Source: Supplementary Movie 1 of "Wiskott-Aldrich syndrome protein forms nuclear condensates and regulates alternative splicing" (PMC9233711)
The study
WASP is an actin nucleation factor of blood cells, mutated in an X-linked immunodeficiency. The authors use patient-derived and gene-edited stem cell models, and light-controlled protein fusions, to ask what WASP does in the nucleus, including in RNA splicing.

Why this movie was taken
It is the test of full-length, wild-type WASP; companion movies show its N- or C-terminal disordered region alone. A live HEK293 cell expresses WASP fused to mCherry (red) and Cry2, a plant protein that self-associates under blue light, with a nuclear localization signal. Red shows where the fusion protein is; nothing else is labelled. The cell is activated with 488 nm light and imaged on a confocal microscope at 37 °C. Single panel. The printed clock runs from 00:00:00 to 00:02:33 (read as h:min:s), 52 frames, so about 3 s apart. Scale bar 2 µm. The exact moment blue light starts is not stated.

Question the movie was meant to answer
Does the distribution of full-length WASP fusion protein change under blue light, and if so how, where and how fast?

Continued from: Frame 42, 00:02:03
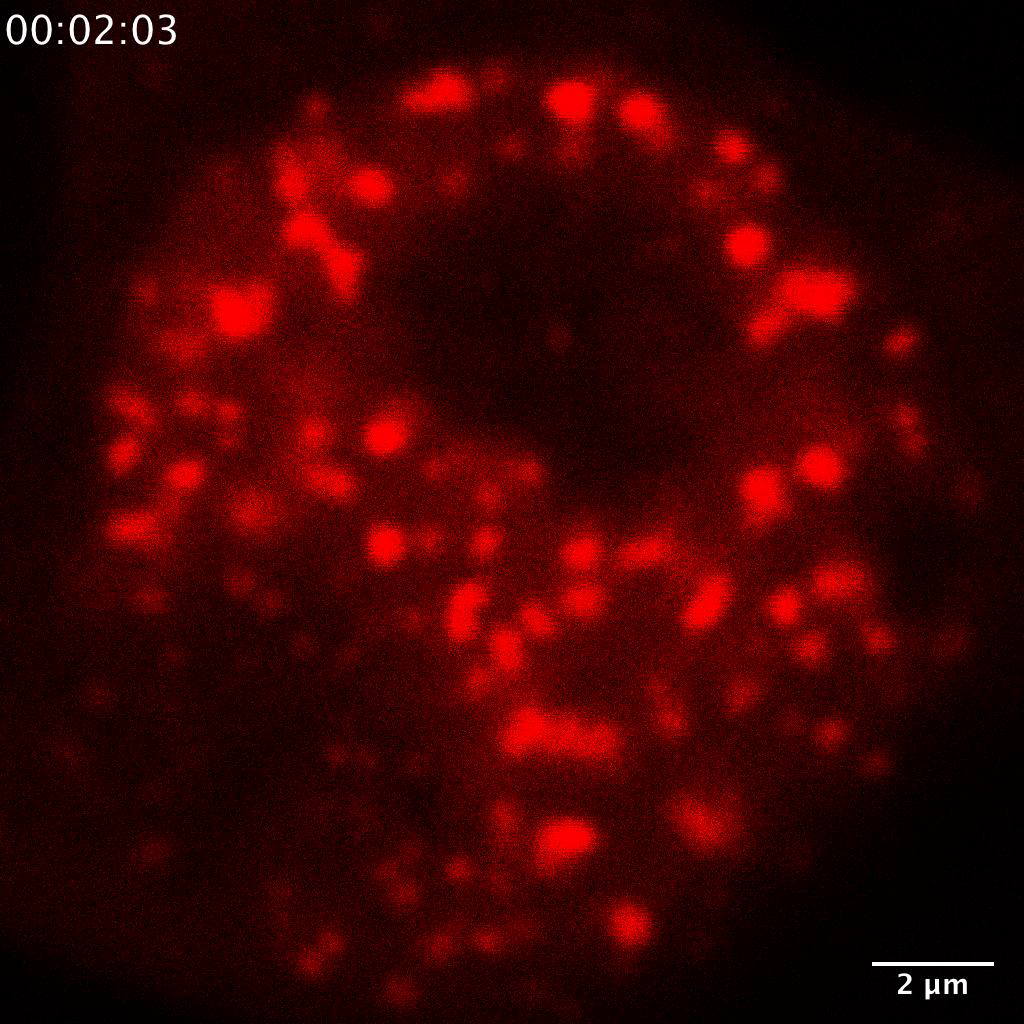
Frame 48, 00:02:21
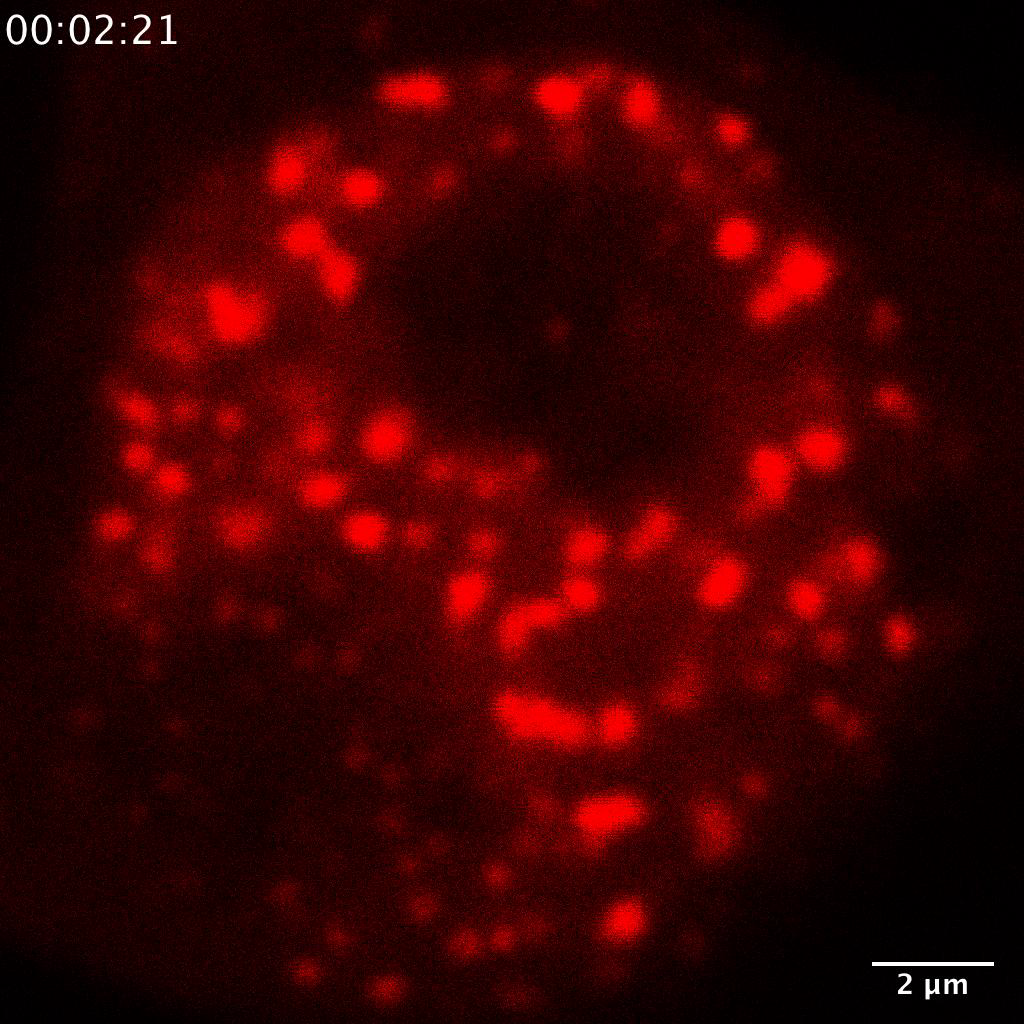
The WASP condensates still exchange neighbours more readily than they fuse. The 2 µm rod in the lower nucleus was less continuous than I suggested: its left lobe pulls away by 126-129 s and rejoins by 132 s, then its right end parts by 135 s. A small focus from above meanwhile reaches its left end and is incorporated into the outline by 141 s, leaving a smaller rod beside a nearly separate focus. Just above, two foci join into a bent rod touching a third.

More cohesive behaviour also appears. The bottom body opens into a hook from 126 s, then closes into a compact oval by 141 s, while the smooth rod toward the right flank stays whole and becomes somewhat plumper. Material inside some bodies can therefore probably rearrange, slowly, while weak contacts yield to motion of the surrounding chromatin.

Foci on the right flank move up as the top moves left and the bottom moves right, strengthening the case for whole-nucleus rotation. The persistent haze and lack of new foci suggest little net assembly.

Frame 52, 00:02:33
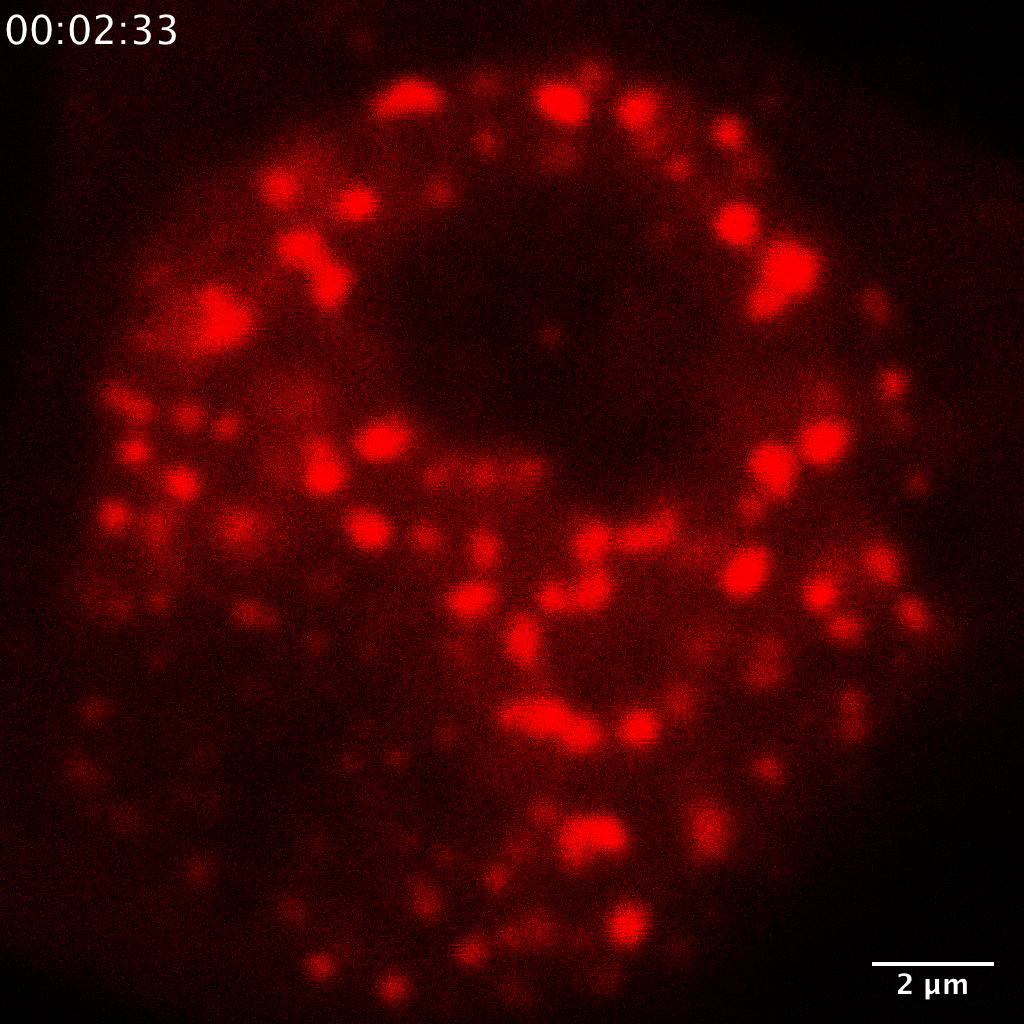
The WASP condensates end the movie still adhering and trading partners, without having matured into large round droplets. Below the probable nucleolus, the bent rod and the third focus become one continuous arc by 147 s. The arc then breaks at a different point by 150 s, leaving its lower lobe alone and its other lobe with the newcomer. Just above, a focus and an elongated body close up until they touch at 153 s. The bottom body, an oval until 147 s, bends open again, so its closing at 141 s was weaker evidence for internal relaxation than I suggested. The plump body toward the right flank does stay whole.

Full-length WASP fusion therefore redistributes within seconds into nucleoplasmic condensates that persist for minutes, largely outside the probable nucleolus, with dispersed haze remaining. Slow, reversible contacts suggest viscous or Cry2-linked material held in moving chromatin. The movie alone cannot separate WASP's contribution from Cry2's, or show any effect on actin or splicing.

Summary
Blue light makes Cry2 self-associate, raising the valence of the nuclear WASP fusion so that weak contacts, from WASP, Cry2 or both, can hold it in condensates. At 0 s the fusion is dissolved through the nucleoplasm and depleted from a probable nucleolus. It turns grainy by 3 s, forms about a hundred discrete foci by 6 s and about 125 by 18 s. The nucleoplasm between them dims about twice as much as the whole nucleus does, so existing molecules are being redistributed. The condensates then coarsen with slowing pace: resolvable bodies fall to about 100 by 48 s and about 75 by 100 s, while their mean area nearly doubles, from about 0.16 to 0.3 µm². From about 100 to 153 s their number is steady, though some loss of faint foci from focus or bleaching cannot be excluded. Throughout, condensates touch, form rods and chains, and often part again. A few stay compact, but none becomes a large round droplet. This suggests slowly relaxing material, probably Cry2-linked or held in chromatin. Haze persists between the bodies, fading mostly with bleaching after the first half minute, so some fusion stays dispersed or in unresolved assemblies. The nucleus turns slowly, and focal movement explains some apparent fading.

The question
Yes. Full-length WASP fusion changes from a smooth pool to discrete condensates throughout most of the nucleoplasm, while the probable nucleolus forms only one small focus and grows dimmer. Frames at 0, 3, 6 and 18 s show this clearly: foci within 6 s, most of them by 9-12 s. These times follow the printed clock, because light onset is not stated. Frames from 33 to 153 s show persistence, with local joining and separation. In the companion movies, the N- and C-terminal regions alone stay without condensates for 4 and 2 minutes. In other work, mCherry-Cry2 alone stayed largely diffuse in HEK293T cells [PMC13604679], although some Cry2 versions cluster strongly [PMC5482817]. Cry2 is therefore probably not sufficient here, and full-length WASP adds something neither region supplies alone. That remains a comparison of single cells whose expression and light dose are not stated, without a Cry2-only or dark control. The paper's droplet-fusion companion shows touching optoWASP bodies becoming one compact body over about five minutes, which fits the incomplete mergers here. This movie itself does not establish liquid behaviour or reversal in darkness.

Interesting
Foci stay small and faint in the lower-left region, where fusion was scarce at 0 s. Condensate growth may be limited by local supply. Confidence is moderate, because this region may lie partly outside the optical plane. Z-stacks and cells with graded expression would test it.

One faint focus appears inside the probable nucleolus by 3 s, together with the others, and persists to 153 s. Only a very weak spot is there at 0 s. It moves left with the nucleolus. It could be a nucleoplasmic pocket or a nucleolar subcompartment that admits some fusion, or signal from above or below. Confidence that it persists is high, but its identity is uncertain. A nucleolar marker such as fibrillarin, with three-dimensional imaging, would locate it.

Top foci move left, left-flank foci down, bottom foci right and right-flank foci up, mostly before 33 s and after 102 s. Together they fit a counter-clockwise rotation of the nucleus by about 10° in 135 s. It does not seem to drive the partings, because condensates kept exchanging partners at 84-102 s, when the rotation nearly stopped. Confidence in rotation is high, and moderate that local motion causes the partings. Chromatin and envelope markers, with tracking before and after light, would separate rotation from condensate movement and show whether illumination matters.

